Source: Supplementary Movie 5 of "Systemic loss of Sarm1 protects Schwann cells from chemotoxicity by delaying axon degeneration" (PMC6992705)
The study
The authors cut sensory axons of the lateral line in living, anaesthetised zebrafish larvae with an ultraviolet laser, film the injured nerve, and compare wild-type fish with mutants lacking Sarm1, a protein previously linked to axon degeneration.

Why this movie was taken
It is the wild-type recording in the part of the study on Schwann-cell behaviour around a cut; a Sarm1 mutant was filmed for comparison. The line is Tg[gSAGFF202A; UAS-GFP; SILL:mCherry]: Schwann cells carry GFP (green) and lateral-line sensory neurons and their axons carry mCherry (red). Three stacked panels appear to show the same field: merge (top), green channel (middle), red channel (bottom). Proximal is probably left and distal right, as stated for the paper's other movies. Spinning-disc z-stacks; the methods give 10 or 15 min between stacks, but the interval for this movie is not stated. No clock or scale bar is visible in the frames supplied.

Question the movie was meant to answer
How do the Schwann cells on either side of a laser cut, and the sensory axons, behave over time after the injury?

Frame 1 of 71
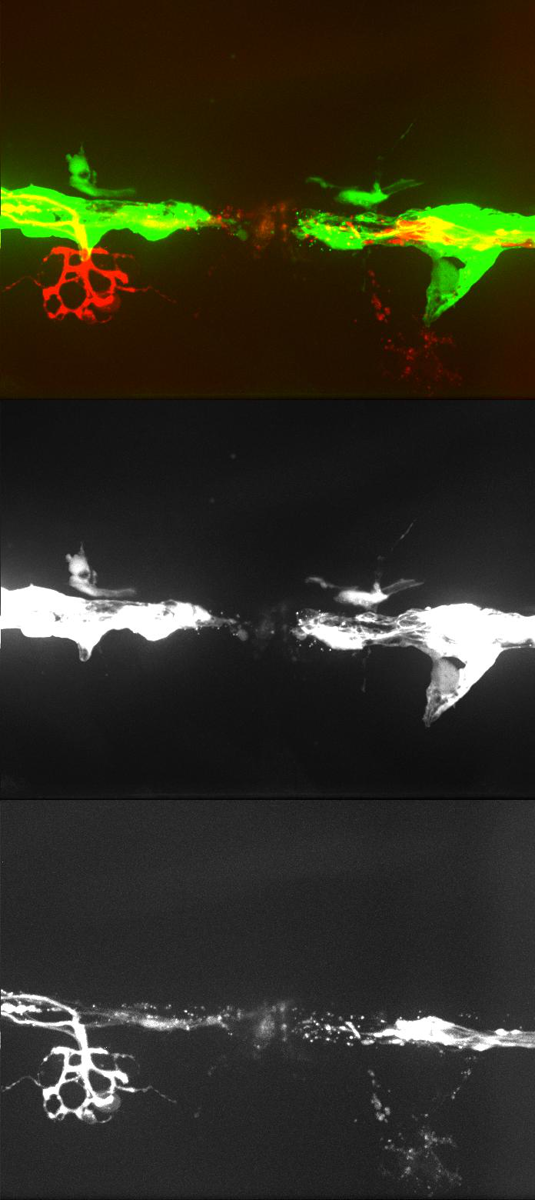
The posterior lateral-line nerve carries signals from mechanosensory hair cells in neuromasts to the hindbrain. Its mCherry-labelled axons come from cell bodies in a ganglion behind the ear, which supply them by axonal transport, while GFP-labelled Schwann cells ensheath and support them. Cutting the nerve isolates the distal axons from their cell bodies. In other work, such severing activates Sarm1, an NAD⁺-consuming enzyme that drives axon fragmentation. This fish has Sarm1, so the movie tests how its Schwann cells respond beside axons able to run that program.

The injury has already interrupted both tissues: the Schwann-cell sheath stops on either side of a gap holding only faint, granular debris. On the presumed proximal side, axons still feed a neuromast, and their terminals form an unbroken basket whose rounded spaces probably hold hair cells. Beyond that branch, the stump is thin and beaded, so damage reaches back from the cut. Distally, axons are in pieces near the wound and the terminal arbor below the nerve is scattered fragments, yet a thick trunk segment remains continuous; degeneration is therefore under way but incomplete. The distal Schwann-cell edge is ragged and vesiculated, probably from direct laser damage, whereas the proximal sheath tapers toward the gap.

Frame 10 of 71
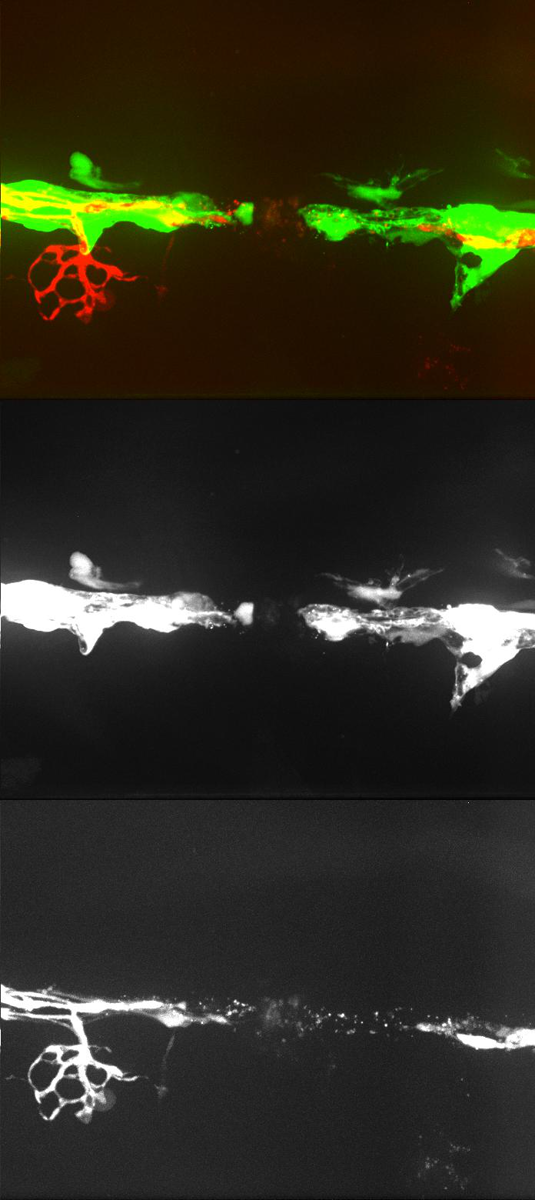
The severed nerve is beginning to clear and reorganise, with the two sides behaving differently. The proximal axons, still connected to their cell bodies, have rebuilt their stump: the thin, beaded mCherry stretch beyond the neuromast branch is now a thicker, more continuous fibre ending near the gap, probably early regrowth or refilling by transport. A faint mCherry process also hangs below the stump from about frame 3, shortening and lengthening between frames, as an exploratory sprout would. The intact neuromast basket persists.

Distally, fragmentation now sweeps along the last thick trunk: its intact end holds until about frame 4, then recedes steadily away from the wound and leaves sparse granules behind. Other work on this nerve found that the timing and direction of fragmentation vary between axons (PMC3780720). The fragment trail toward the lost arbor disappears early and arbor debris fades, suggesting clearance.

Among the distal Schwann cells, a dimmer GFP-positive cell body in the side branch slips onto the nerve's underside by frames 3-4, toward the wound, then stays there, leaving a hole in the branch. It may be a migrating Schwann cell. A compact GFP body appears at the proximal edge by frame 4, probably a rounded cell or shed fragment. The sheath has not bridged the gap; the whole distal field shifts, so edge displacement there need not mean retraction.

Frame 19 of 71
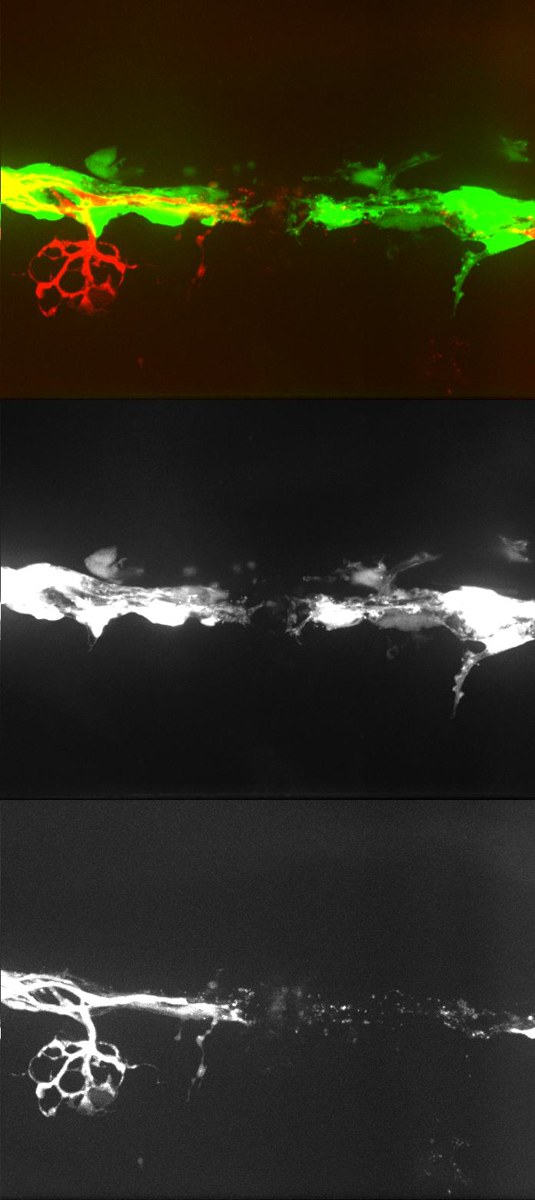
The distal axons are finishing their breakdown while the cells on both sides of the cut explore the gap. The last thick distal trunk keeps disintegrating from its wound-facing end, which becomes scattered mCherry granules and leaves only a short stretch farther along the nerve. This fits the self-destruction expected of axons with Sarm1, although the movie does not show Sarm1 activity.

The Schwann cells beside it survive. From about frame 15 their blunt distal edge sends thin, changing processes into the gap, probably actin-driven exploration. The side-branch sheath narrows to a slender, beaded strand, perhaps remodelling after losing its axons. The proximal sheath advances slightly, but no bridge is clear.

The proximal axons thicken and extend to the wound margin. Their first faint sprout shrinks to a stub from frame 14, and a second, beaded one emerges closer to the wound at frame 17, where no process hung before. It lengthens by frame 19, so this is new sprouting and not the refilling of an old branch. The compact GFP body breaks up by frame 14, and rounded GFP pieces, one also holding mCherry, now lie above the proximal nerve. That favours debris from a dying cell, possibly carried off by unlabelled phagocytes.

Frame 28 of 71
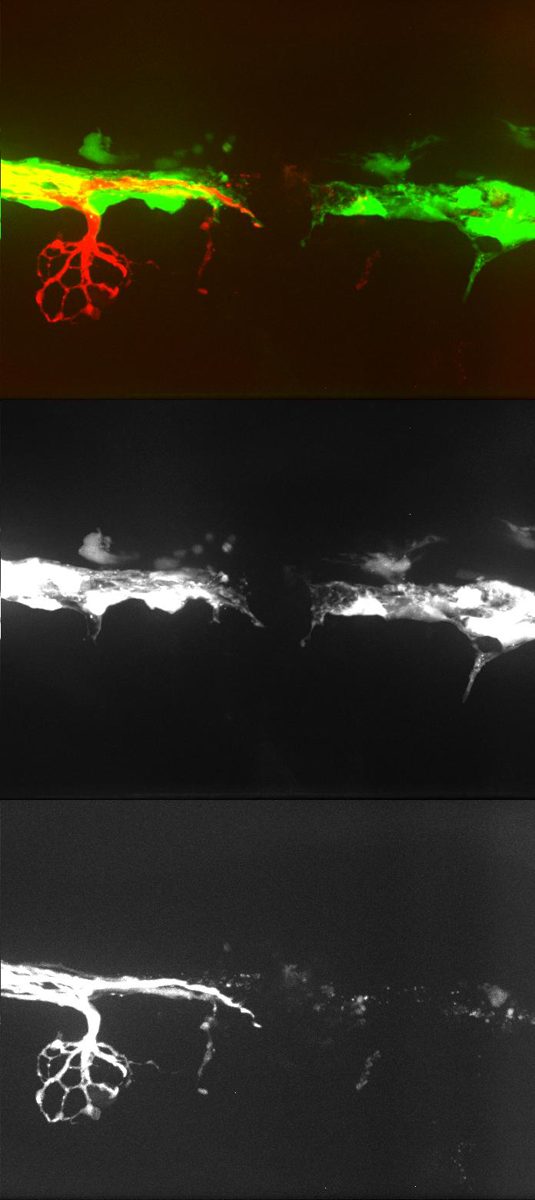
The proximal axons are now regenerating into the wound while the last distal axon remnant is lost. Their mCherry-filled stump narrows into a tapered tip that curves into the gap, with a thin GFP-positive Schwann-cell process alongside it; the frames do not show which leads. The second sprout lengthens quickly by frame 21, then shortens and becomes beaded, as an exploratory branch without a target might.

Distally, the remaining trunk stretch breaks into granules around frame 23. Some debris gathers in rounded clumps where the GFP signal has holes, probably phagosomes in Schwann cells or unlabelled phagocytes pressed against them. From frame 22 an mCherry-laden body off the nerve shifts and changes shape, as a debris-carrying macrophage would.

The distal Schwann cells repeatedly reshape a process angled down into the gap, and their side-branch strand shortens. The sheath gap remains open. Rounded GFP bodies still lie above the proximal nerve, so the debris there is moved aside before it is removed.

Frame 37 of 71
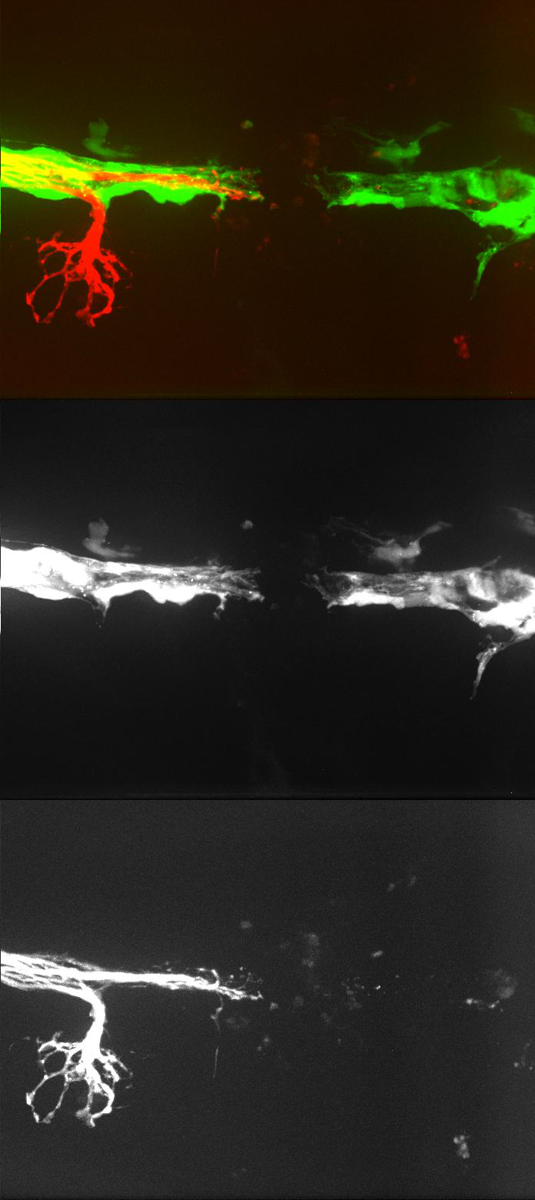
The axons' regrowth has stalled at the wound margin while their Schwann cells catch up. The curved mCherry-filled tip straightens, splays briefly around frames 33–34, then becomes finer and beaded without net advance, probably as growth cones search and withdraw. The proximal sheath extends around that tip, so their ends now nearly coincide. The failed side branch thins to a faint thread, although a short GFP-positive process now hangs at its base; support there did not keep the rest of the sprout.

The distal Schwann cells withdraw their downward process and, by frame 37, spread fine processes toward the proximal stump. Their sheath becomes thinner and more open, with enlarged unlabelled spaces, perhaps remodelling after axon loss. Both edges remain exploratory; no bridge forms.

Distal mCherry granules become sparser. A bright, debris-laden body appears below the nerve at frame 29, moves distally and compacts, then dims in place, as a macrophage digesting its cargo might. The neuromast's connected axon terminals also remodel: several closed loops open, possibly with hair-cell rearrangement, although imaging stress cannot be excluded.

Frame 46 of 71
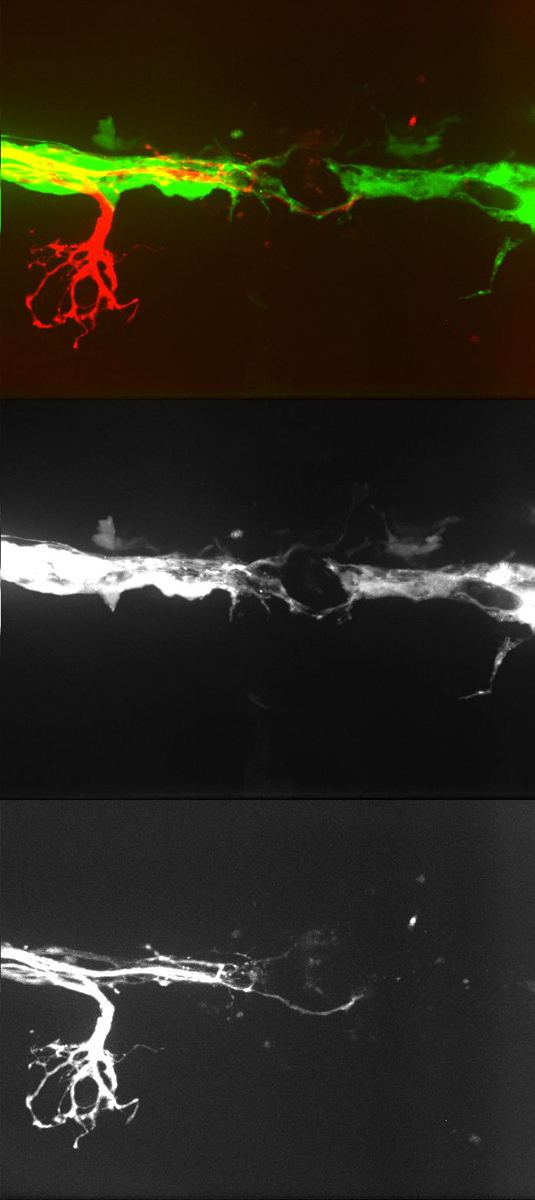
The Schwann cells now bridge the wound, and a regenerating axon follows the bridge almost at once. From frame 39 the proximal Schwann cells extend a slender process down into the gap. Faint axon sprouts start along its base at frames 40–41 but pull back by frames 42–43, while the glial process continues, broadens at its tip in frame 42 and by frame 43 appears to meet a short process from the distal cells, although a projection cannot prove membrane contact. By frame 44 one fine axon already covers more than half the bridge, and by frame 46 it reaches the distal sheath. Earlier work on this nerve also saw stalled axons resume once they contacted distal Schwann cells (PMC4457030). This order suggests that glia lead, probably by offering an adhesive, growth-permissive surface, though a very thin pioneer axon could be too dim to detect.

A fainter upper GFP process arches over the gap by frame 44 but bends away from the nerve, ending in a fan-shaped tip; a weak axon sprout enters its base. Between the two routes lies an unlabelled space with faint mCherry material. The distal sheath, now nearly free of axon granules, survives as a possible pathway, while its unlabelled opening enlarges. From frame 43 the neuromast terminals also push short sprouts beyond their basket.

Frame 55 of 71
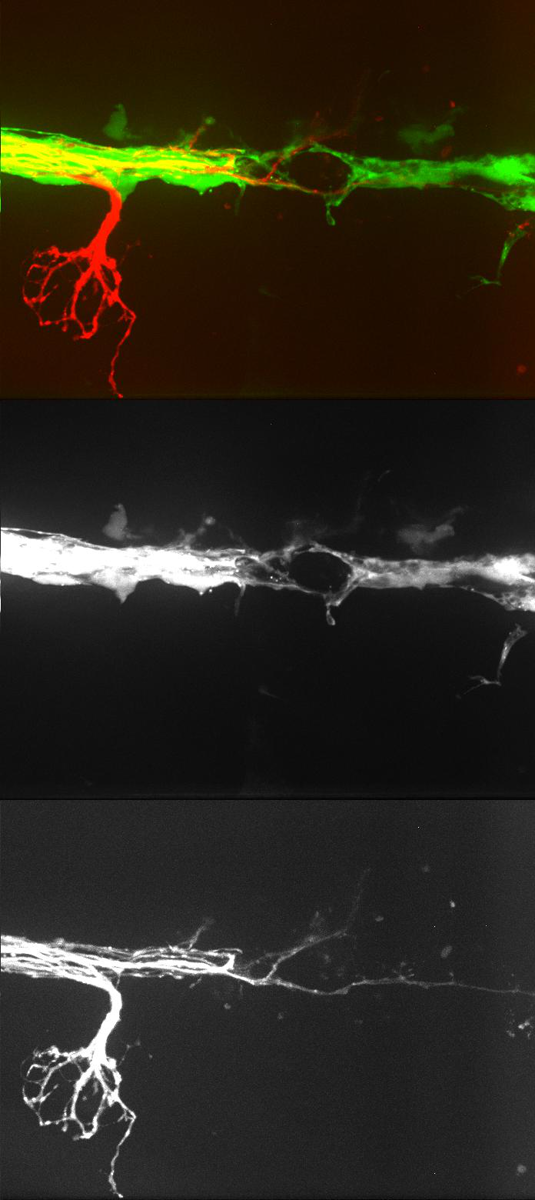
The regenerating axon has re-entered the surviving distal Schwann-cell pathway and keeps the pace it gained on the bridge. It extends along the underside of the sheath from about frame 47 and reaches the edge of the field by frame 52, advancing per frame about as fast as it crossed the gap. The stall therefore ended when the glial bridge closed, before the axon touched the old sheath's interior. A continuous Schwann-cell surface is probably what growth had lacked. The axon remains very thin, as a pioneer would.

A process from the upper edge of the distal sheath meets the proximal one by about frame 48, so Schwann cells now ring the unlabelled space. The upper axon sprout takes the other glial route: from frame 48 it climbs along the faint GFP process that bends away from the nerve. A glial track can thus carry an axon the wrong way.

A cluster of mCherry granules appears above the distal nerve at frame 47, is at the wound edge by frame 49, lies below the nerve at frame 51 and leaves distally after frame 52, probably cargo of one or more roaming macrophages.

Two neuromast terminals lengthen beyond the basket. One extends until about frame 50 and has withdrawn by frame 54; the other grows from frame 49, with a splayed, growth-cone-like tip at frame 53. No GFP-positive process accompanies them, so axon outgrowth here does not require a visible Schwann-cell track.

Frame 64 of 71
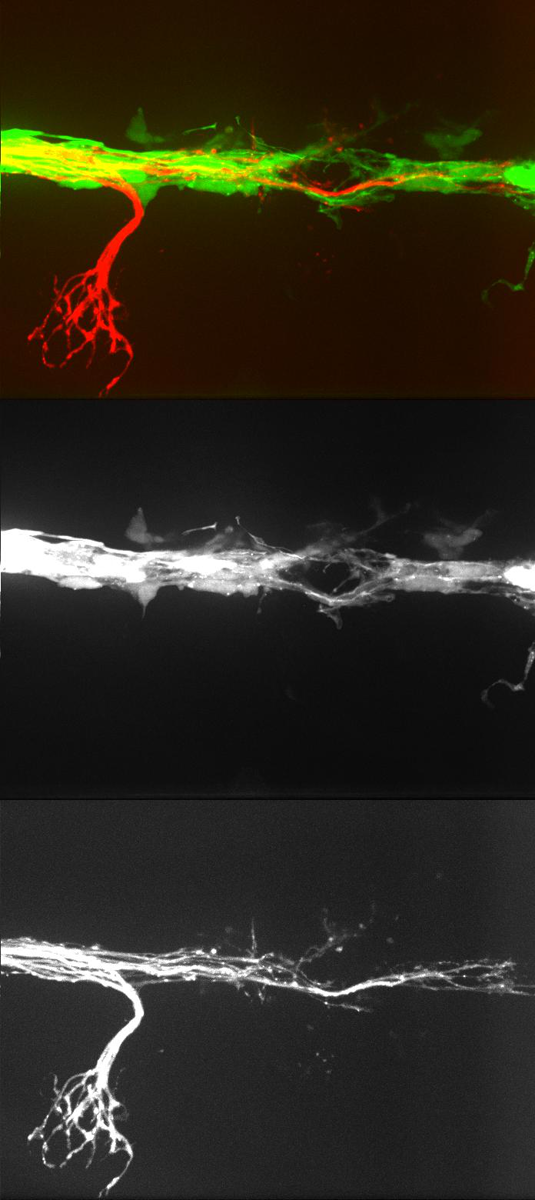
Follower axons are now turning the pioneer's route into a nerve bundle. From frame 58 the thin fibre across the wound thickens, and a strong mCherry front advances past the gap by frame 59, nearing the far edge of the field by frame 63, while the faint pioneer is still visible ahead of it at first. A moving front favours additional axons growing along the first one over simple filling of the pioneer by transport, though both may contribute. By frame 64 the front has splayed into several fine strands within the old distal sheath.

The misrouted upper axon branch stays strong until frame 58, then becomes beaded and breaks into dim fragments. The GFP-positive process along its path persists, so loss of its glial track does not explain the pruning; lack of a target or of companion axons might. Meanwhile the Schwann cells thicken the bridge, spread ruffled sheets beneath it, where another faint sprout appears by frame 62, and send processes across the unlabelled space. That space shrinks to less than half its area by frame 61, then widens partly.

The neuromast sprout reaches the edge of the field, then beads, kinks and swells near its end, as a growth cone that has stalled might. Its basket also loses closed loops and shifts relative to the nerve, possibly through movement of the neuromast or skin.

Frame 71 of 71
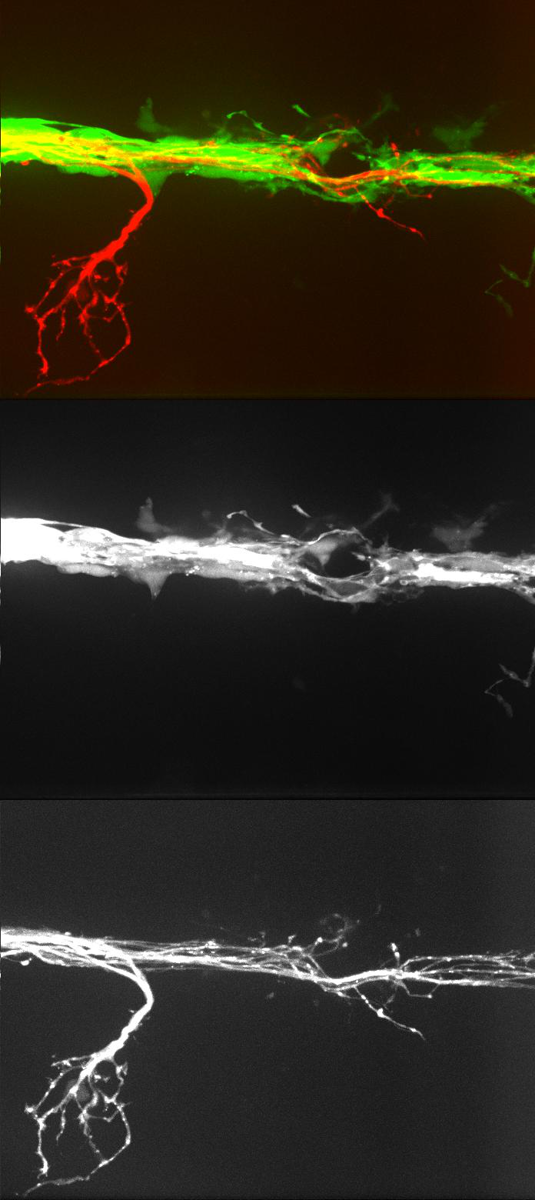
Regeneration is being consolidated at the bridge: several mCherry-labelled axons now cross it and run as separate strands through the distal sheath to the edge of the field. This supports follower growth over simple filling of one pioneer. Guidance remains imperfect. The sprout beneath the bridge strengthens by frame 67 within the Schwann cells' ruffled sheets, then from frame 69 its beaded tip grows past them, away from the nerve, where no GFP-positive process is seen. No axon visibly enters the old distal side-branch strand, so target reinnervation is not shown here.

The Schwann cells keep remodelling the bridge. Their unlabelled space is clearly ringed at frame 71 but remains much smaller than when the ring first closed, so the glia have kept part of the ground they gained while something still excludes them.

At the connected neuromast, the long terminal turns back proximally by frame 67 and runs along the edge of the field, where its end cannot be followed; by frame 70 a neighbouring terminal has met its path and forms a new, wide loop. The basket thins into fewer, beaded branches around larger spaces. These axons remain attached to the nerve, so this is probably terminal remodelling rather than Wallerian degeneration, although hair-cell loss or imaging stress could contribute.

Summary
Lateral-line axons depend on transport from their cell bodies, so the cut doomed the distal axons. The distal Schwann cells outlasted them here, although in other work prolonged denervation kills these glia (PMC4457030). Times are frame numbers; at the methods' 10 or 15 min per stack, the movie would span roughly 12 or 17 h.

Distal axons were already fragmenting in frame 1. From about frame 5 the last thick trunk broke up from its wound-facing end outward and was gone by about frame 23; granules beside the wound thinned until about frame 43. This is consistent with Sarm1-dependent degeneration, although Sarm1 activity was not imaged. Proximal axons refilled or regrew to the margin by frame 19, then stalled while sprouts searched and shrank.

Distal Schwann cells probed the gap from about frame 15. Proximal cells extended a process from frame 39, which appeared to meet the distal cells by frame 43. A thin axon was on this bridge by frame 44, reached the distal sheath by frame 46 and left the field by frame 52. Followers thickened this route from frame 58, leaving several strands across the bridge by frame 71.

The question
The movie answers this clearly for this wild-type nerve: Schwann cells on both sides survive, probe the gap and bridge it, the proximal cells making the longer late extension (frames 15–43). Distal axons fragment and largely clear (frames 1–43), while proximal axons stall, then regenerate along the bridge and through the old distal sheath (frames 44–71).

It only partly answers who leads. The visible order favours glia, and earlier work saw growth resume on contact with distal Schwann cells (PMC4457030), whereas another study saw proximal glia follow pioneer axons (PMC4214607). In the paper's Movie 6 an axon crosses an open gap with no visible GFP bridge, so a bridge may not be essential. A dim pioneer could also be missed, and a projection cannot prove contact. Target reinnervation is not shown. One wild-type movie cannot reveal what Sarm1 contributes; that needs the mutant comparison and replicates.

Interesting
First, the axon's long stall ended within one frame of apparent bridge closure, and its pace in the distal sheath (frames 47–52) was similar to that on the bridge. Another sprout followed a GFP-positive process away from the nerve (frames 48–58), then fragmented although the process remained. Glia may supply a track, but survival of the branch may need a target or companions. Confidence in the order is high, in the cause moderate; ablating the bridging process would test it.

Second, Schwann-cell processes ringed an unlabelled space at the wound by frame 48; it shrank to less than half its area by frame 61 and stayed small. In the paper's macrophage movie (Movie 1), a similar round space at the cut stays dark while labelled macrophages crowd around it, so scarred tissue, another cell or matrix is as likely as a phagocyte. Confidence in the space is high, but in its content low; macrophage and matrix labels in this line would help.

Third, the still-connected neuromast terminals lost closed loops (frames 29–37), sprouted outward (from frame 43) and thinned by frame 71. Injury upstream of regrowth might trigger remodelling, or hair-cell loss or imaging stress might. Confidence in the change is high, in its cause low; uncut controls, sparse imaging and a hair-cell reporter could separate these.

